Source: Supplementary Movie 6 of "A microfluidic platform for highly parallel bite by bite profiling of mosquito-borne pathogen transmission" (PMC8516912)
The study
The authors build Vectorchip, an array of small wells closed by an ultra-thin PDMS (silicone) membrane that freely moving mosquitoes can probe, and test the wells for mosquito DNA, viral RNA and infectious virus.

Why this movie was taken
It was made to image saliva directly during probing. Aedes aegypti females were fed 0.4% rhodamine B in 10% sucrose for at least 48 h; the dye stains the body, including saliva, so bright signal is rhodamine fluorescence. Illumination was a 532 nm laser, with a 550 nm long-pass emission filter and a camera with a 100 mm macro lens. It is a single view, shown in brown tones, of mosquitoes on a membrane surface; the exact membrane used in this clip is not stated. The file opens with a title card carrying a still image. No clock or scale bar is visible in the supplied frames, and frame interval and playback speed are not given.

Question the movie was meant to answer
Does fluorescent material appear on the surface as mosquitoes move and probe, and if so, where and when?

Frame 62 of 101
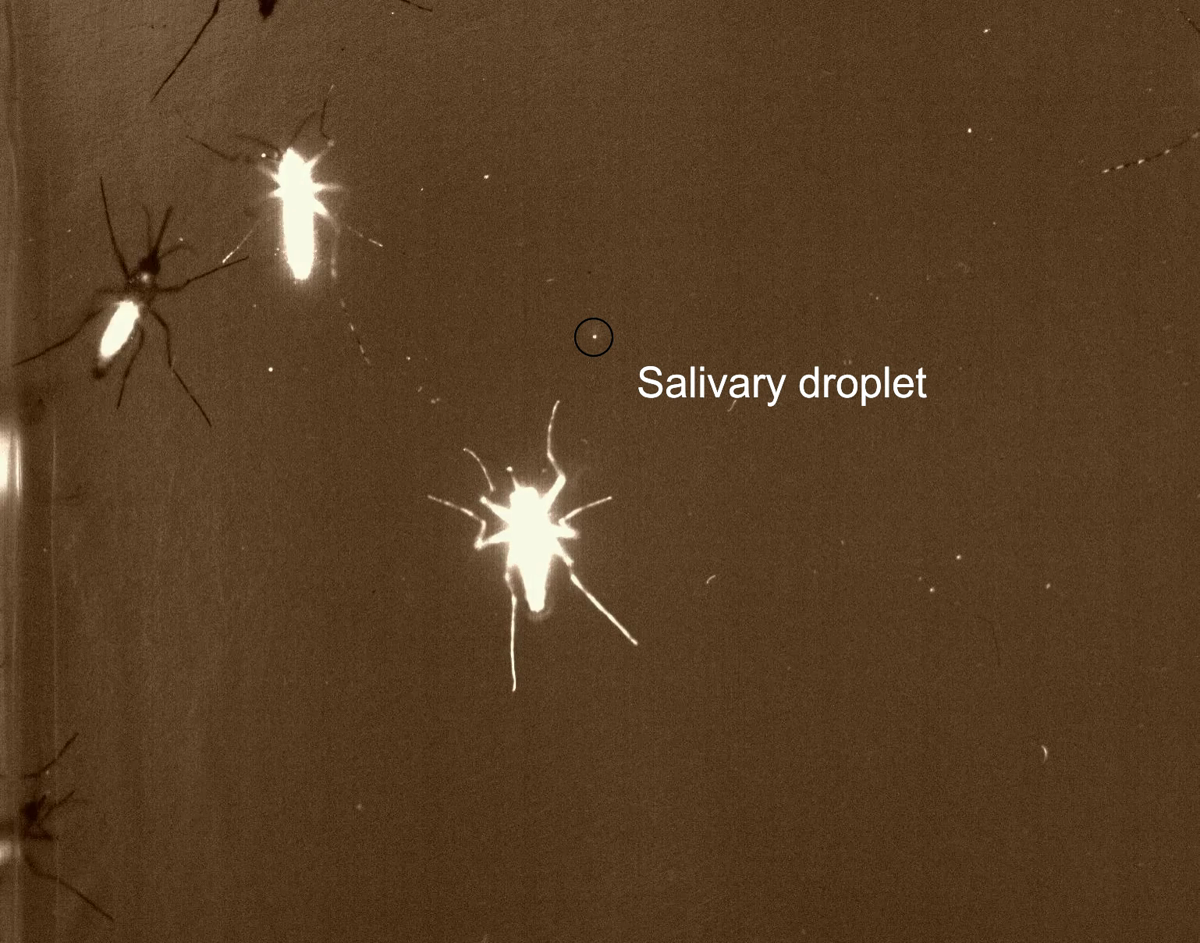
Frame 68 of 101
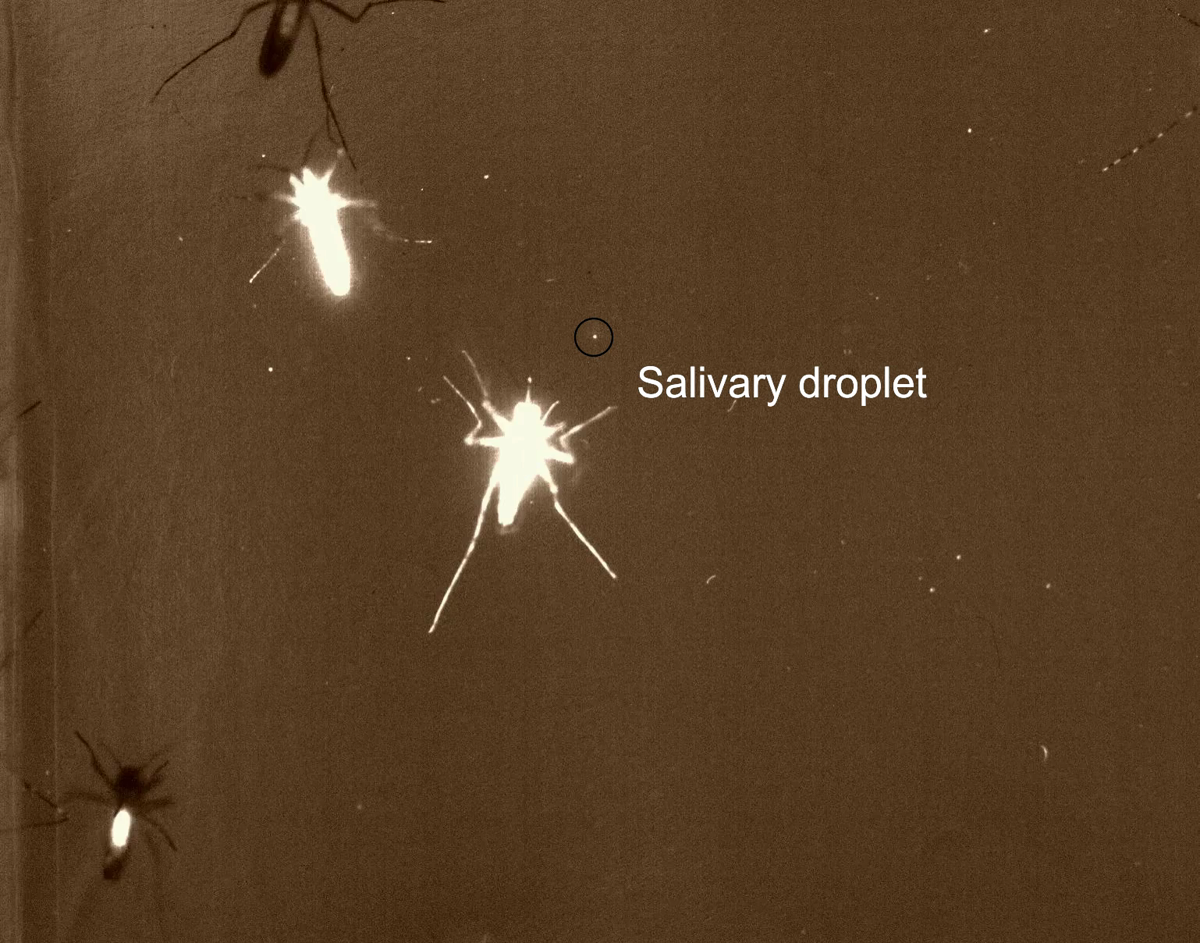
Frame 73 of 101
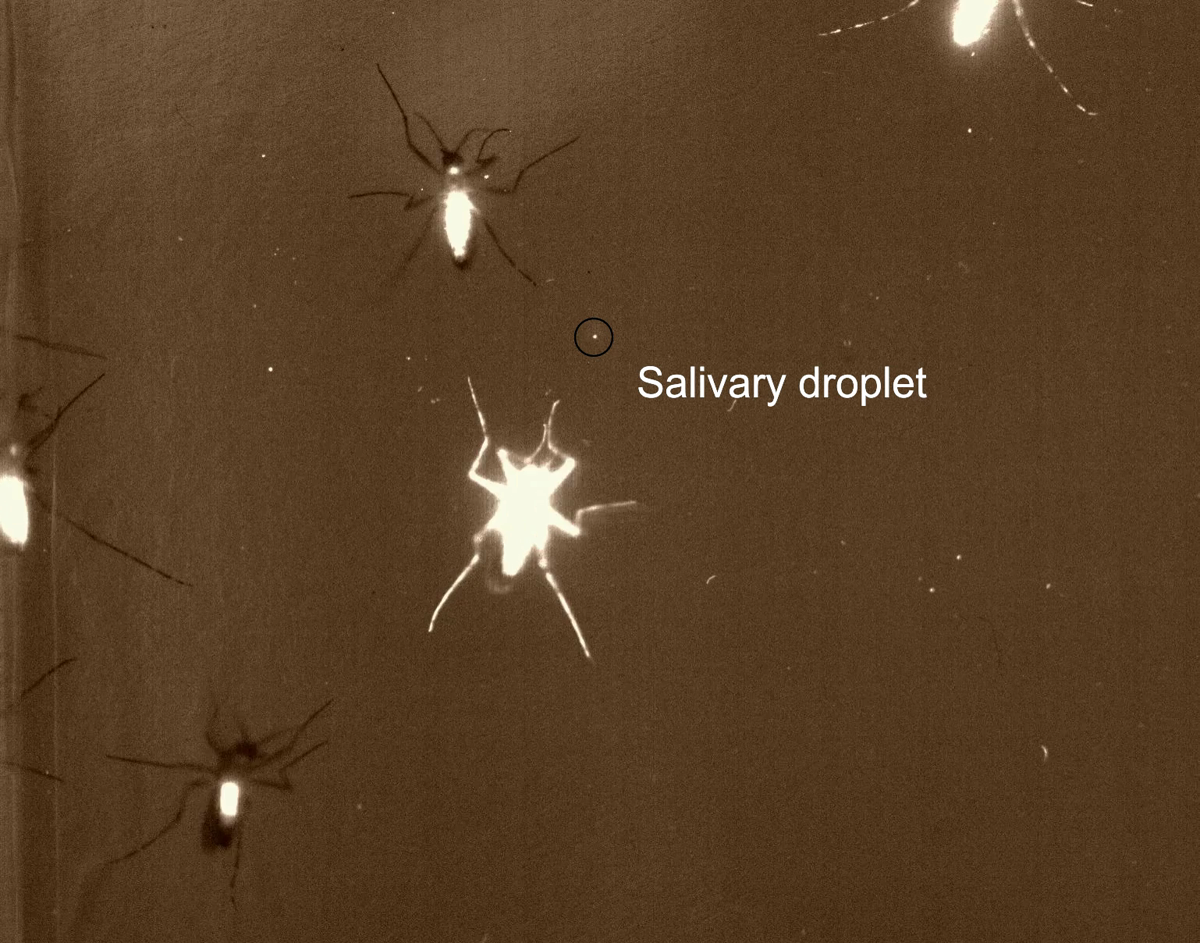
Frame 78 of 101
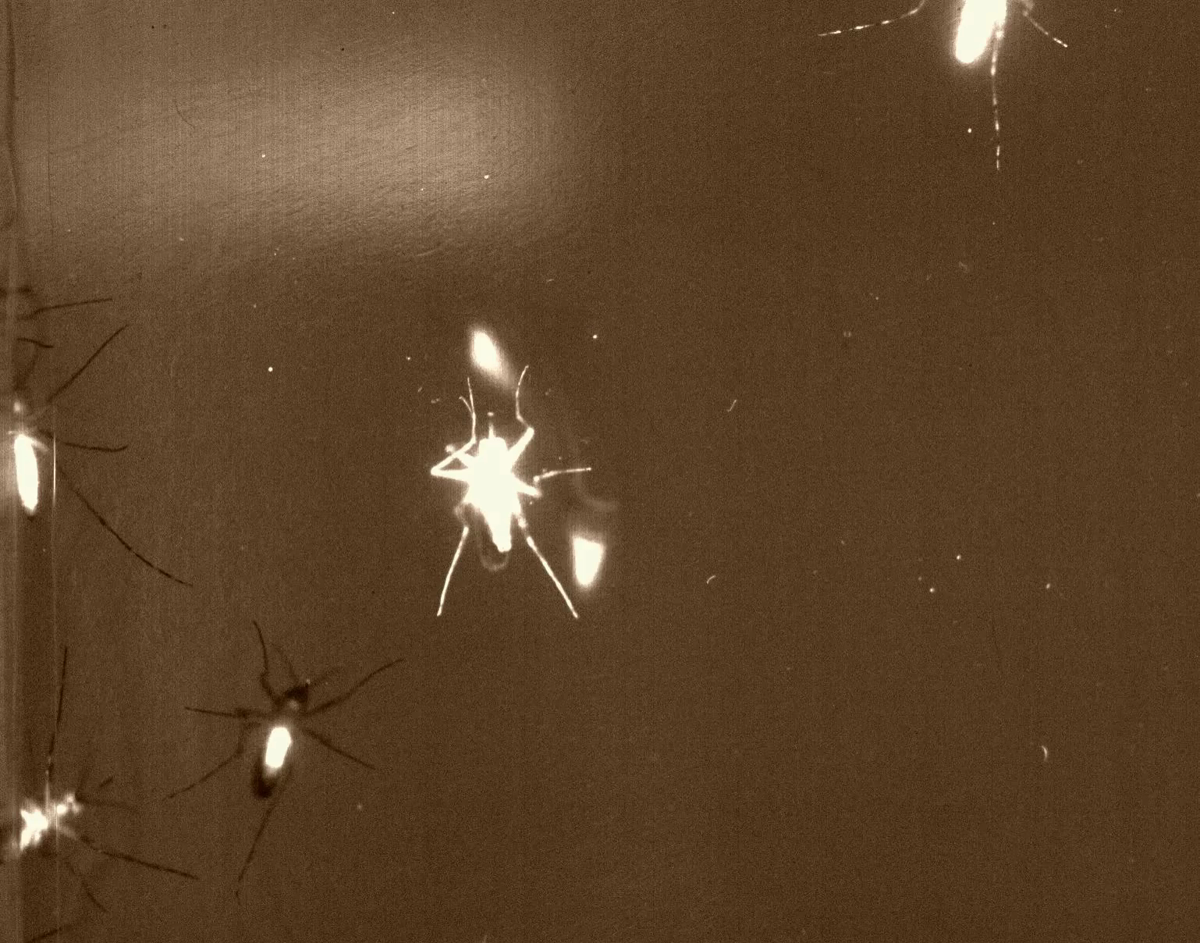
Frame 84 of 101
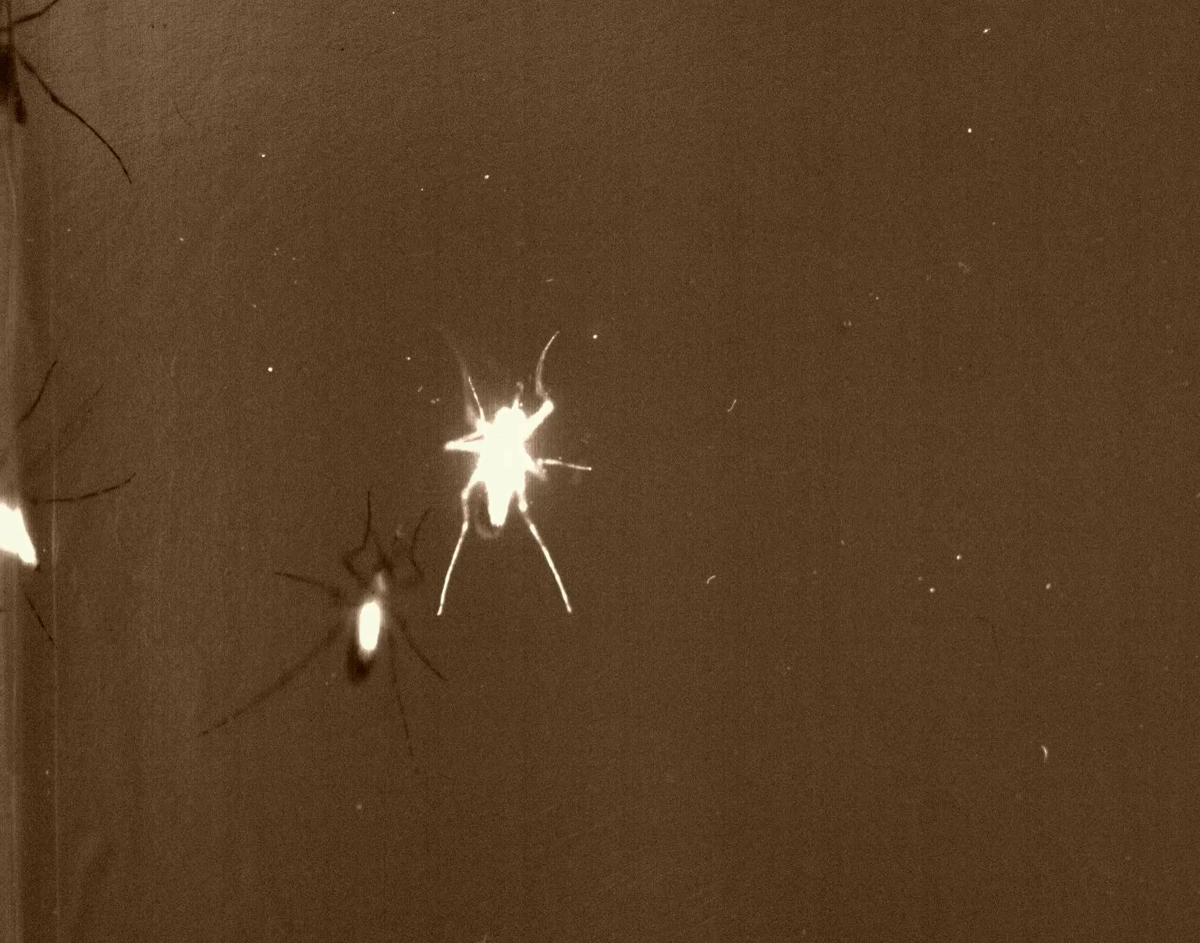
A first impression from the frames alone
Her later rests leave stronger marks than her first, longest rest, which argues against simple wiping of dye. Seen: her first long rest (about 56-62) leaves only a faint dot, and her next touches leave faint specks. The later rests exposed at about 84-88 and 97 leave brighter dots. Inference: if dye were only rubbing off wet labella, the first contact should mark most and later ones progressively less, and a longer rest should mark more. The reverse order suggests active release that varies from probe to probe, for example salivation starting or increasing after several exploratory touches. It also means contact time alone does not set deposit size. Alternatives are re-wetting of the labella between touches, deeper deposits that look dimmer, or uneven illumination. This is one female with few touches.

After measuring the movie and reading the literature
Dot brightness follows contact length, not touch order
In this one dye-fed mosquito, ten successive touches left dots whose brightness did not rise with touch order but tended to be higher when her mouthparts stayed longer, so the claimed late increase is not supported.

Mosquitoes fed a fluorescent dye leave bright dots where their mouthparts touch a membrane. The first reader saw one female leave stronger marks at later stops than at her first and longest, and took this as a sign of active salivation rather than wiping.

The tests the claim needs are touch order, contact time, and females that cannot salivate. The first two went against it; the third cannot be done here.

I followed the tip of her proboscis and asked what remained at each place it had stopped. Ten sharply imaged touches gave, in order, 461, 465, 141, 343, 462, 9, 181, 695, 93 and 714 units, with noise near 26 per frame. Two late touches out of ten did leave dots about 1.5 times the first; that part of the observation is real. But three other late touches left little or nothing, and order explains nothing overall (rho 0.09, p=0.40). Her first stop also left two dots side by side, together about 926, as much as any later stop. 'Frame 97' is only the moment a dot is uncovered.

Contact length does better: all four one-frame touches are weaker than all six longer ones (rho 0.77, p=0.007). I hold this loosely. With only her seven clear dots the link is weak (0.38-0.44, not significant), a one-frame touch may be hovering, and her first touch, 7 frames, left less than later touches of 4. So time is not the whole story, which is the small part of the first reader's inference that survives.

Of the other females, one can be tested for order: 1090, 424, 1071 for 4, 1 and 3 frames, with no rise and the briefest touch weakest. Two more left one measured dot each, including the circled droplet, brightest at about 1507 after about 17 frames. The two other movies I opened are not fluorescent.

What is seen is dot brightness. Whether the dye is expelled saliva or rubbed off is untested; females with cut salivary ducts, used in another study, would be the control. The source paper already shows such droplets and plots 44 volumes from near zero to about 2.4 nL, without ranking them by touch in what I read. Variable droplets are therefore known; the late increase is not supported. I score this low.

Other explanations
1. Salivation that begins or increases after exploratory touches (first reader), about 7%. For: touches 8 and 10 are the brightest of female B. Against: order rho 0.09 over 10 touches, late touches 6, 7 and 9 near-empty or weak, and the right-hand female shows no rise. The needed control, females unable to salivate with stained labella, is absent.
2. Dye wiped from labella, re-wetted between touches, about 40% as the transfer mechanism (compatible with the best explanation). For: the labella are bright at every touch; longer contact would transfer more. Against: no fall with order, so a simple exhausted film is not favoured. Not separable from saliva here.
3. Illumination or focus differences, about 10%. Pre-existing dots such as (408,358) at about 800 are steady, against gain drift or bleaching. Spatial illumination could not be calibrated: labellum peaks are clipped at 244-250 in display at touches 1, 8 and 10, and background (64-68) may be mostly offset.
4. Several releases merged in, or one split between, neighbouring dots (touches 1 and 2 are 5 px apart), about 50% contributory. This makes comparison of single dots fragile.

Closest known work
Nearest: PMC8516912 (source, passages opened): same assay, variable droplet volumes plotted. Left as new: only a small per-touch series in one female against order and contact frames.
PMC8960802 (passages opened): Aedes aegypti with cut salivary ducts; secretion falls eightfold, and operated females that probed repeatedly without feeding secreted 0.08 nL. The missing type of control; no per-touch dots.
PMC7295235 (passages opened): longer permitted probing raises the chance of malaria infection. Same direction as a contact-time effect, but different parasite and readout.
PMC3521732 (passages opened): Anopheles; bubbles, possibly saliva, at each mouthpart movement during probing. No volumes per touch.
PMC7535929 (passages opened): BiteOscope; probing and proboscis taps imaged, no saliva measure found in the passages.
PMC10959522 (title and opening only): sporozoites expelled vary widely.

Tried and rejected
Corrected from my first draft: it counted seven dots and omitted weak touches 3, 6 and 9 and the upper-left female (263,155; about 6 frames, flux 944), and said every settled touch left something, which is wrong. It also used other females as counter-examples though only one of them is testable for order. Rejected: drift or bleaching; many nearby specks as her deposits (present before landing); frame 97 as a rest. Other weak dots, e.g. (332,675), (242,548) and (44,550), were measured but not assigned a contact time. Blurred tip positions at 67 and 85 left nothing and were not counted as touches. Not possible: real time, volume, female identity across visits, mechanism.

